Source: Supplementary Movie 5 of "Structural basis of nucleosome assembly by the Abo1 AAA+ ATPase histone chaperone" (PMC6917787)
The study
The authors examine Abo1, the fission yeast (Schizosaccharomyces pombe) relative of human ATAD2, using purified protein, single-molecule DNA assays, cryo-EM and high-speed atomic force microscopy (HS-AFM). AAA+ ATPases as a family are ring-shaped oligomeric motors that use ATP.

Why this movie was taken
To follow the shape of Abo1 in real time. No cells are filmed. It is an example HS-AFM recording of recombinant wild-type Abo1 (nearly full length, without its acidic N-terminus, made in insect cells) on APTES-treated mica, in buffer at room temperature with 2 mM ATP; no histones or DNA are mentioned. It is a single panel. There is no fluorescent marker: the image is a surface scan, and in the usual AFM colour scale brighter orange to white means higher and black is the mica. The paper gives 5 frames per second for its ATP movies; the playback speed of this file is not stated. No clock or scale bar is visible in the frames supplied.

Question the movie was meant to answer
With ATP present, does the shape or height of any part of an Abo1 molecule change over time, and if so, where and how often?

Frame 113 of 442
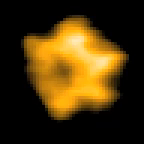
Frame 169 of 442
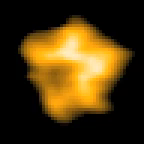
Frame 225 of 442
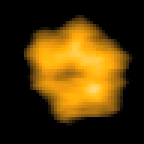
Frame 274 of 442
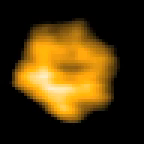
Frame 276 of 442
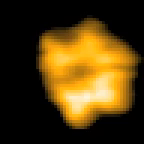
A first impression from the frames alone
Single subunits of an ATP-supplied, substrate-free Abo1 ring drop and recover in no fixed order. Seen: lobes disappear and return one at a time while neighbours stay out. F is low and C lost for one scan around 113-114, E is low at 152, F is back at 227, D is low at 240 and F is low at 276. By the notes, five of six positions are used, low states last from one scan to about 68 scans, and no march round the ring appears. Established: many AAA+ models expect ordered rotary hydrolysis on a substrate. Inference: without histone, Abo1 may fire its subunits irregularly, each low lobe being a seam or one nucleotide state. The companion mutant comparison in the notes favours hydrolysis, but from one molecule.

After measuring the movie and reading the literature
Ring subunits drop in no fixed order
In one six-part yeast protein ring supplied with ATP, five of the six parts repeatedly sank and came back in no clear rotary order, which the source paper already reports and plots for this same movie.

Abo1 is a ring of six ATP-using subunits. In this HS-AFM movie of one wild-type ring with ATP, lobes of the star vanish and return. After aligning every frame and measuring height at each lobe tip, I find this real: 5 of 6 lobes switch between two levels, and the top-left lobe dips for at most two scans but never stays down. The named examples hold: right lobe absent for one scan at 114, bottom lobe low at 149-159, left lobe low for 68 scans at 159-226, lower-right lobe low at 234-251. The 32 steps between 33 events show no clockwise or anticlockwise preference; a weak order could escape this test. 'One at a time' holds only in the first half: 110 of 216 frames after frame 226 have two or more lobes low.

The cause is untested here. No movie without nucleotide, with ADP or at varied tip force is supplied. One more wild-type molecule (Movie 6) also drops and recovers lobes; one Walker B molecule (Movie 7) loses a lobe near frame 36 and does not regain it, with stills of a second in the supplement. That agrees with a need for hydrolysis to cycle. It does not show that each drop is one hydrolysis event: drops last up to 13.6 s, use is very unequal, and late frames look mechanically disturbed. The authors told a referee that attachment may bias use.

The finding is the paper's own. Text and Fig. 6e report random ring opening without substrate, and Fig. 6e plots this very recording. A commentary repeats it, the ATAD2 paper repeats the cycling, and ClpB was earlier filmed without clear rotary shift of its seam.

Two side points remain. Fig. 6e marks subunit 6 open late with bars nearly copied from subunit 1, but the lobe there is up in the three long windows; I cannot tell a plotting from a scoring matter. And timing looks coupled: 15 of 24 risings come within one scan of another lobe's fall, against about 5 by chance. It is weaker before frame 320, not significant there at one threshold pair, and only weakly repeated in Movie 6. The late traces show no general mutual exclusion, and lobes also rise together more than chance. A seam passed on directly could explain it; so could tilt, rotation or alignment jumps.

Score: low, because the stated finding is published for this movie; the coupling is only a lead.

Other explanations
1. Tip force or surface detachment drives or biases the switching (about 35% as a major contributor, especially late; can coexist with the best explanation). For: 110 of 216 late frames have two or more lobes low, co-closings are enriched (11 against 4.6, p=0.015), streaks occur on the right, 361-396 looks partly detached, and the authors concede surface bias and rotated or side-on views. Against: the first half is clean and the one Walker B molecule here does not cycle.
2. Whole-ring rotation carries one fixed gap round (about 10%). For: lobes look alike and handoffs resemble gap jumps; a 60-degree jump cannot be excluded for single events. Against: six-lobed periods occur, A never stays down, and A's peak angle hardly differs when B is low (140.8 against 144.8 degrees).
3. Scan noise or registration error (about 3% for the drops themselves). Against: states last tens of frames and are visible in raw frames.
4. Ordered rotary firing hidden by 0.2 s scans (about 10%). Against: the resolved low states often last seconds. 32 steps exclude a strong order, not a weak one.

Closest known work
PMC6917787 (source, opened as listed): same molecule, same conclusion; nothing of the stated finding is left as new.
PMC7289582 (opened, relevant passage): commentary repeating that Abo1 ring opening is random.
PMC10539301 (opened, passages): human ATAD2 by HS-AFM, disappearing blades; restates that wild-type Abo1 cycles and Walker B breaks once. Differs in protein; symmetry breaking increases with H3/H4.
PMC5984625 (opened, passages): ClpB by HS-AFM, no clear rotary shift of the seam, read as possibly random rather than sequential. Differs in protein; often two opposite seams.
Left beyond what I read: the handoff timing lead and the subunit-6 mismatch.

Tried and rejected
Rotary order: no direction bias in 32 steps. Mutual exclusion after frame 226: number of low lobes no more regular than shifted traces (variance 0.94 against 1.04, p=0.39). Co-openings not enriched (2 against 4.8, p=0.95); co-closings are (11 against 4.6, p=0.015), which fits a whole-molecule cause as well as a handoff. Handoff weaker before frame 320. Registration jumps at handoffs (3-12 px) overlap the general range (median 4.2, 90th percentile 9), so registration is not excluded as a contributor. Not run, no calls left: order test in Movie 6 and a registration-free repeat of the handoff test.

